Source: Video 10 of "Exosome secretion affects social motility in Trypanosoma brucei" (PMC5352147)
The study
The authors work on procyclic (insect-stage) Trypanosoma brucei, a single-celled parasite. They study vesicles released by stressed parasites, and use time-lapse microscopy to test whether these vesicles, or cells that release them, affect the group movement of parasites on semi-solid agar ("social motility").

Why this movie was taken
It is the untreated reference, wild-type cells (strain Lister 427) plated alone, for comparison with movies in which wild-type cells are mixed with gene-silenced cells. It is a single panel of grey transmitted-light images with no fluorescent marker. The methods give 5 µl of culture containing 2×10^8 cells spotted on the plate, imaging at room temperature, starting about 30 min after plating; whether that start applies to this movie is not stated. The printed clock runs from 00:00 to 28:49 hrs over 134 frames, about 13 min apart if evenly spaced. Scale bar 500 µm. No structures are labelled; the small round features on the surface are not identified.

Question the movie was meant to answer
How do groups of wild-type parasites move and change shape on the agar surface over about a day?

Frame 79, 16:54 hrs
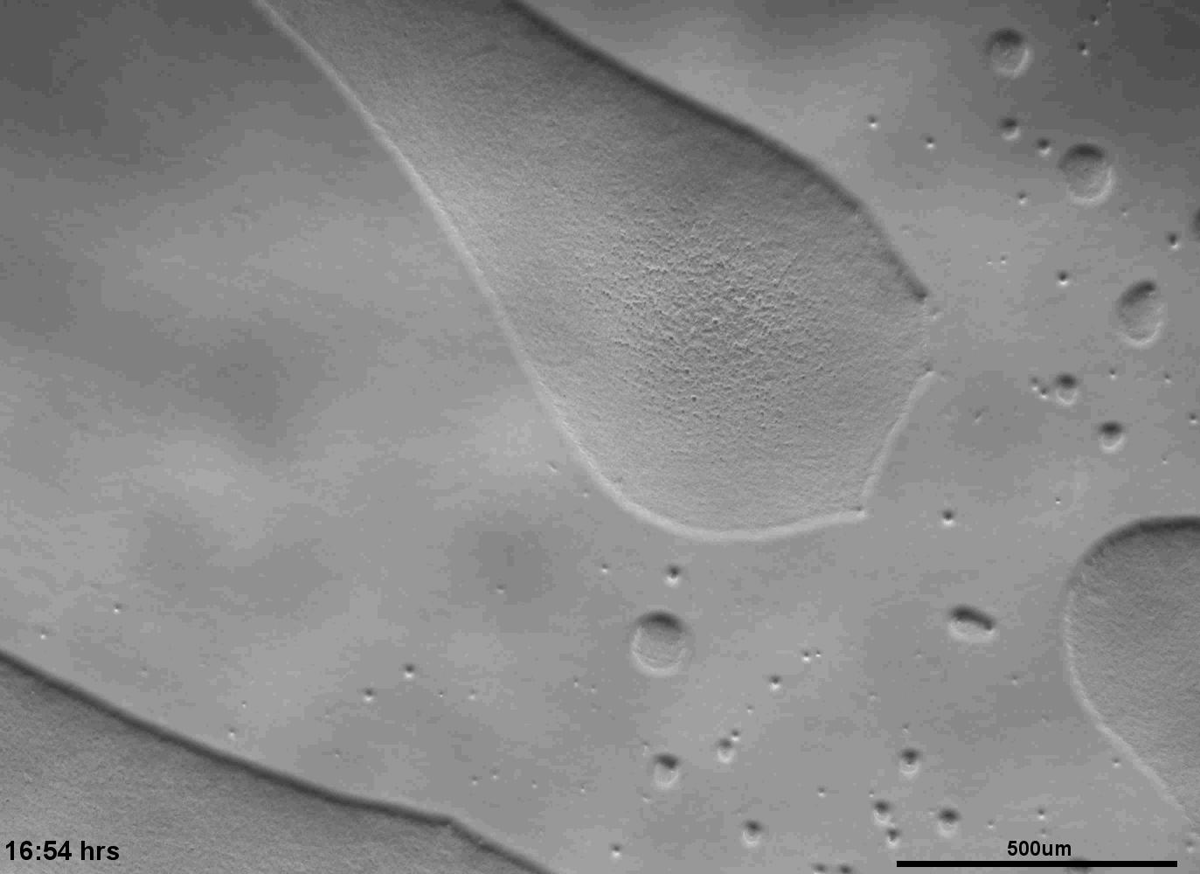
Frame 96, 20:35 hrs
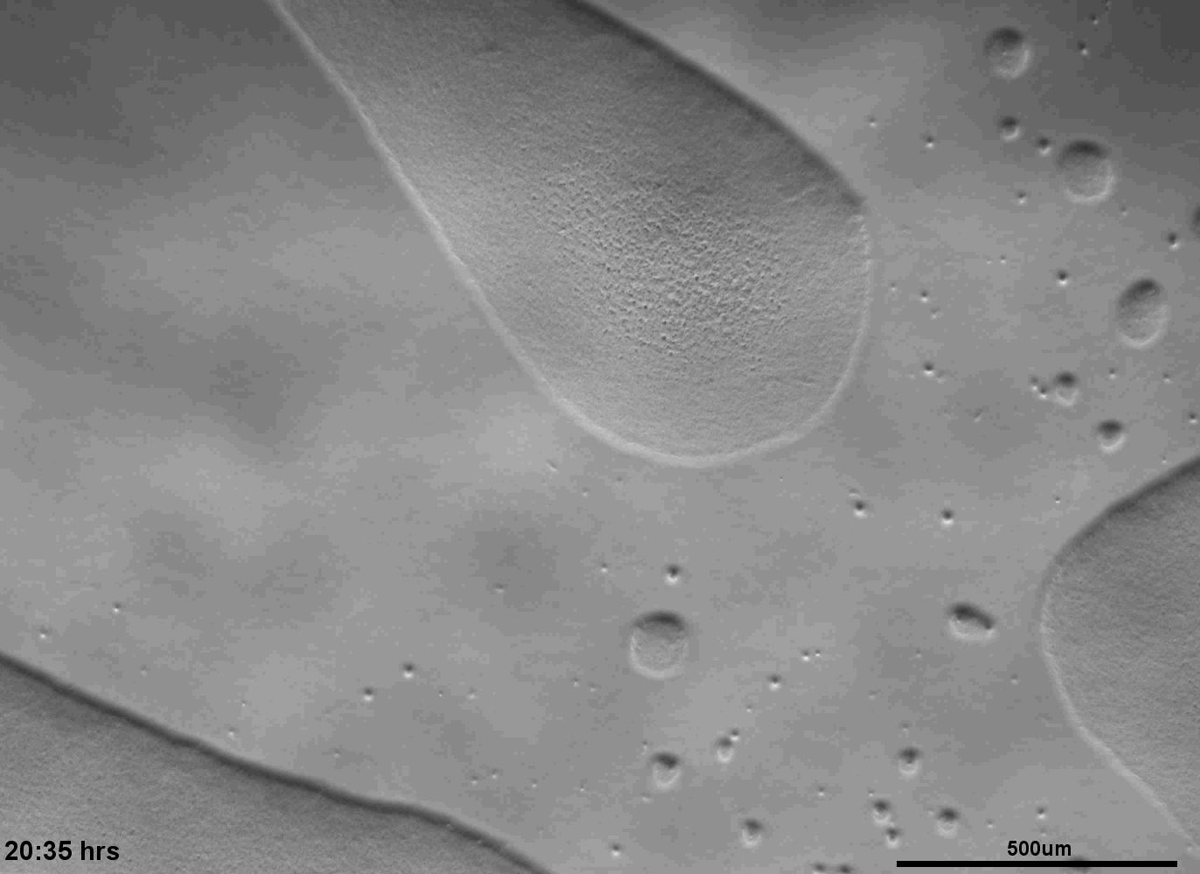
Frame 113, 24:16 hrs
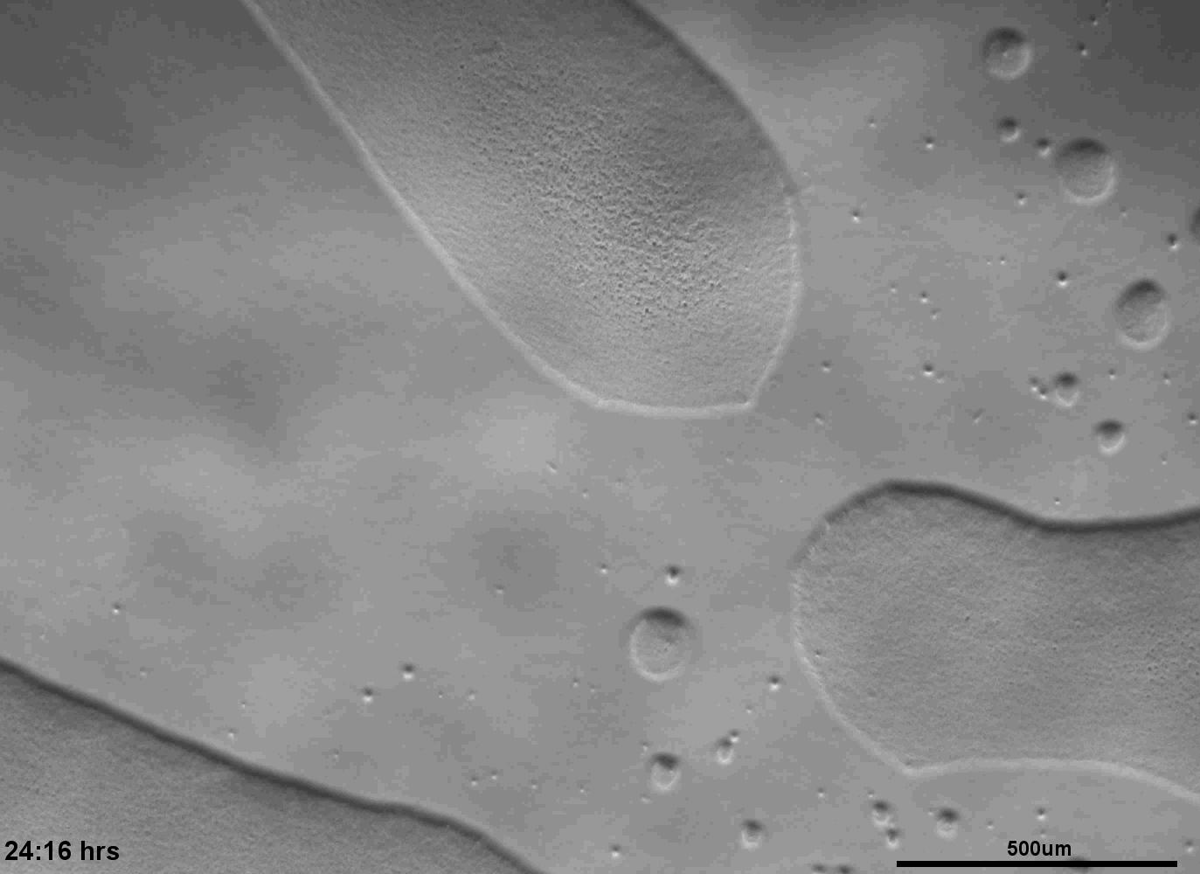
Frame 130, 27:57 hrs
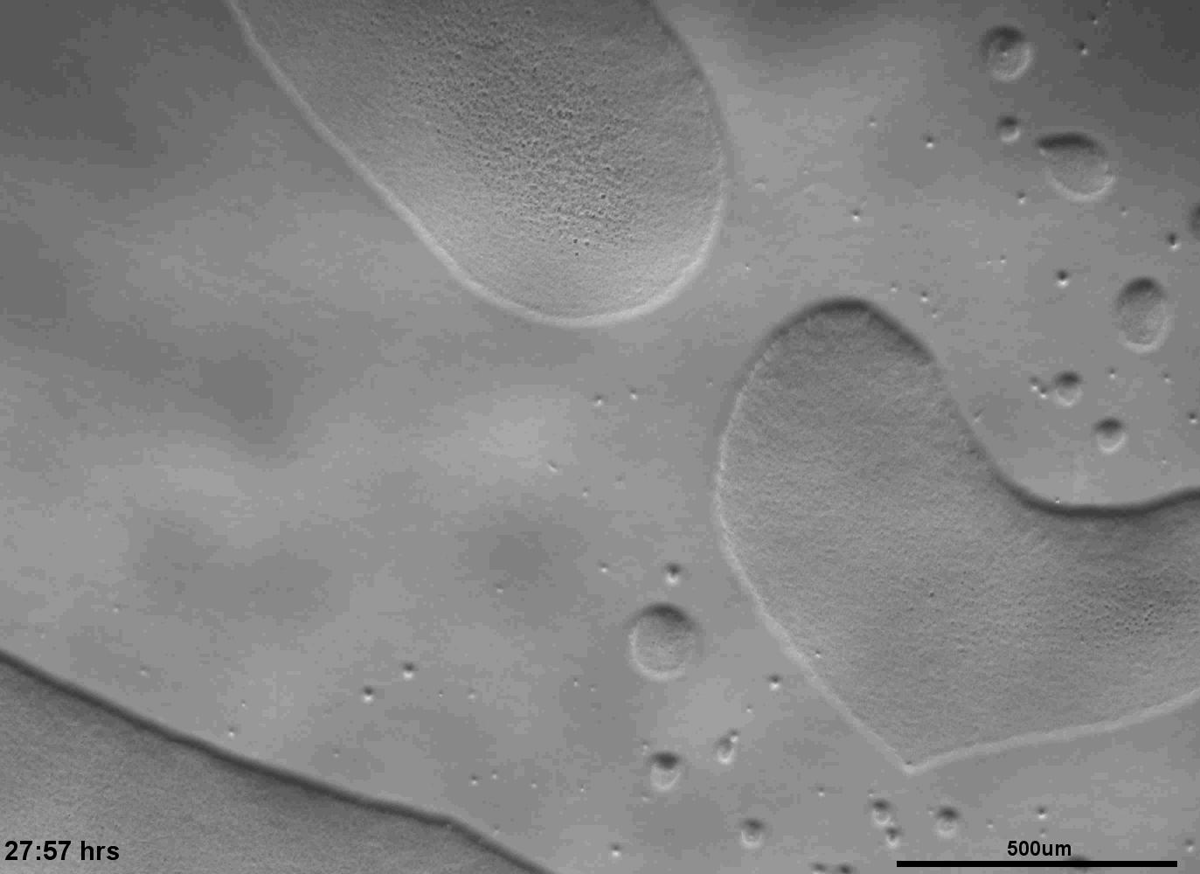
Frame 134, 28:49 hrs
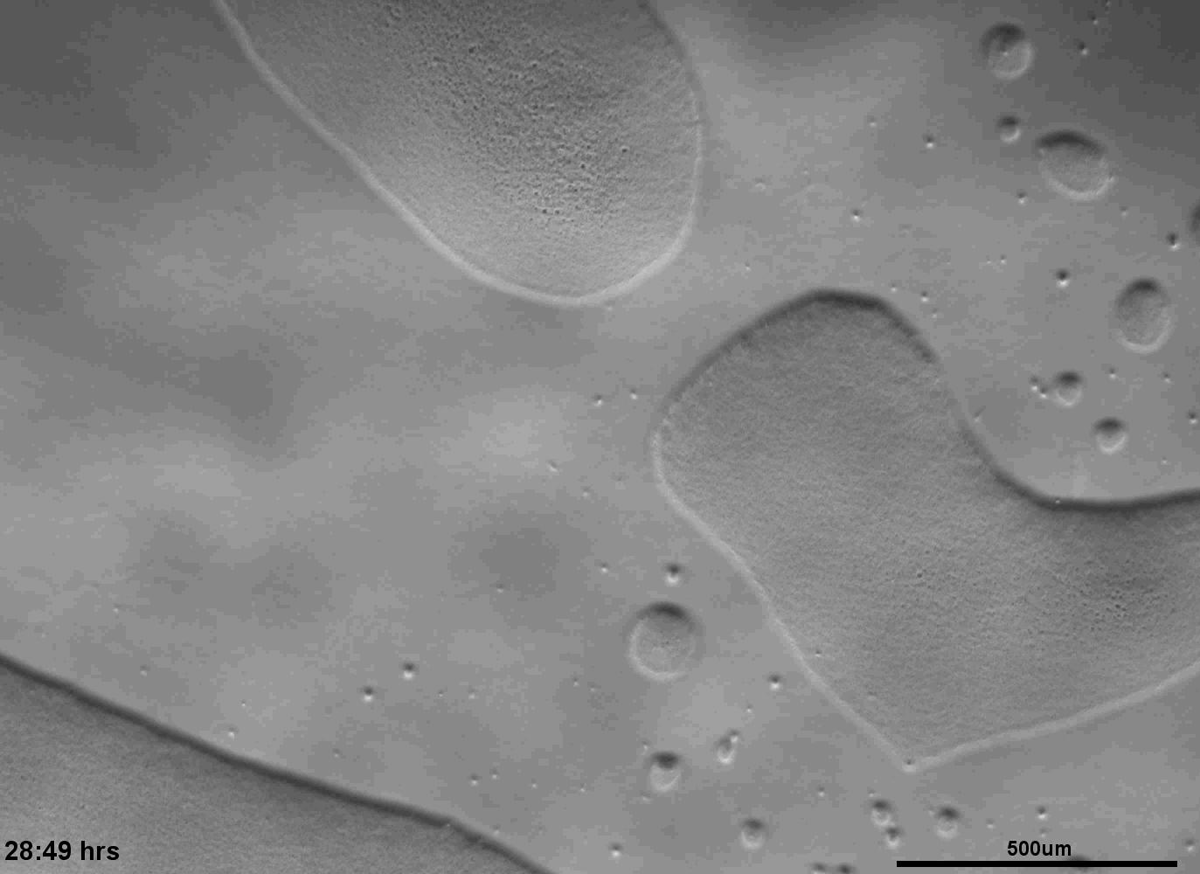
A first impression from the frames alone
New lobe starts where beads shed by the neighbour are captured, and grows over the neighbour's former ground. Seen: two beads mark places where the larger community's rear corners were anchored until about 13:30 and 17:30. The newcomers' flank absorbs features there by about 23:50 and bulges. That bulge becomes the lobe that grows toward the retreating group, almost entirely over agar the larger group once covered. The lobe's outer margin runs roughly parallel to that group's old gap-facing flank, offset by up to about 200 µm. Inference: captured fluid may break the straight edge and choose the turning direction, and previously wetted or conditioned agar may be easier to re-wet. This is an alternative to avoidance, or to a chemical cue, for the turn. The vacated ground is at least not repellent.

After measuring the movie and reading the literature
Trypanosome lobe regrows over ground a neighbour vacated
In one movie, a group of trypanosomes on agar meets two tiny beads where a retreating neighbour's edge was once anchored and then grows a lobe over the neighbour's old ground, but bead contacts as a set do not speed up the edge and the cause of the turn is untested.

The tests that the causal claim needs came out against it or could not be run. As a set, bead contacts do not move the edge more than ordinary places do: for eight contacts the median one-frame jump is 37 µm against 33 µm at 2,922 other points crossed by the same front (p=0.32), and the later advance is no greater (p=0.67). Used agar is not easier ground: the newcomers stalled for over three hours 147-178 µm inside the neighbour's old footprint. Drops and pre-wetted tracks cannot be tested from a movie.

What is seen is real. In this wild-type reference movie of procyclic trypanosomes on agar, a large group withdraws while a second group enters from the right. Two beads that anchored the large group's corners until frames 63 and 81 are met by the newcomers' edge at frames 109 and 110, and a bulge follows that becomes a lobe. Of the ground gained afterwards, 96% had been covered by the larger group, against 79% of the rim on offer. The lobe's gap-side margin overlaps the old flank within a median of 1-15 µm but is not parallel to it, so the reader's description of a parallel, offset line is not right for that side.

Two contacts of nine do stand out: a large drop at frame 97, whose contact ends the stall, and bead B (99th and 96th percentile jumps). Bead A is ordinary, and four of nine contacts were followed by little or no advance. In S5 a bead contact made no lobe. In S13 two lobes arose with no visible captured bead. In S11 one of two contacts came before a lobe, which lay about 75% off ground covered in the record. The full sequence repeats in none of five movies opened.

Best reading: a film-like colony edge makes a finger into space freed by a retreating neighbour, while beads locally bend, hold or release the edge. Mechanism is untested. That this vacated ground did not keep the newcomers out is seen in this one case; pH or other cues were not measured.

Figs 10, 11 and 12 of the source paper do not mark or discuss it. The nearest paper opened, PMC7987620, already describes fluid borders, receding edges and pinched-off drops in these colonies. What is left is one case of regrowth over a neighbour's former ground, worth a replicate and little more.

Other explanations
1. Bead capture started this lobe and set its direction (about 15%). For: timing at frames 109-111; B's 80 µm jump; the drop at 97. Against: A's jump is ordinary; no group effect (p=0.32 and 0.67); 4 of 9 contacts (C pair, D, G, H) were followed by 37 µm or less; contacts without a lobe in S5 and in S11 at frame 57.

2. Used or wetted agar guides or eases growth (about 15%). For: 96% of gain against 79% of rim on used ground; 98% v 69% for frames 97-108. Against: in frames 78-90 gain was 31% used against 56% of rim; over three hours of stall 147-178 µm inside the footprint; speeds on used ground 50-135 µm/h are no higher than about 110 µm/h for the lower-left group on ground not seen covered (left edge, frames 1-13) or about 95 µm/h in S5 (by eye); margin not parallel to the old flank; S11 lobe mostly off recorded ground.

3. Chemical cue such as a pH gradient (about 15%, overlaps with the best explanation). Not measured. Growing toward the other group is against simple repulsion, but that group is itself retreating.

4. Artefact (under 3%): drift at most 2 px, edges plain by eye.

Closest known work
Nearest: PMC7987620 (opened, part read). T. brucei projections are a cell layer held by a fluid border; trough borders stay put or recede; speeds tens to hundreds of µm/h; tips pinch off drops while the stream left behind retracts; fingers of neighbours are inhibited or deflected. Same: fluid edge, retreat, drops, finger growth. Left as new: only a second group regrowing over ground a first group vacated, seen once.

PMC2813273 (passages): groups recruit cells through a pseudopod, merge, and divert from others. Same: edge moves out where it meets cells. Differs: not beads or vacated ground.

PMC8807625 (passages): self-made pH gradients, repelled by acid, attracted by alkali. Differs: no vacated ground in the passages read.

PMC13489481 (passages): model in which collisions make boundary sites walkable. Same: surface state changed by cells. Differs: no experiment with a second group.

PMC11653114, PMC4214818 and PMC9429929: search listings only, not opened.

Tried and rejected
Needed tests that came out against or mixed: (a) do bead contacts speed the edge? No as a set: 8 contacts v 2,922 points, p=0.32 and 0.67; my first reading of a check as capture jumps had no such null. (b) Is the lobe edge parallel to the old flank? No; my earlier statement of coincidence is narrowed to overlap in position. (c) Is used ground faster or easier? No, stall inside it. (d) Does it repeat? Not in S11.

Not possible here: placing drops, pre-wetting tracks, measuring pH, and replicate wild-type movies with two groups. Limits: nine contacts give little power; the p values treat them as independent; ground covered before frame 1 is unknown; the rim null ignores which side was already advancing.

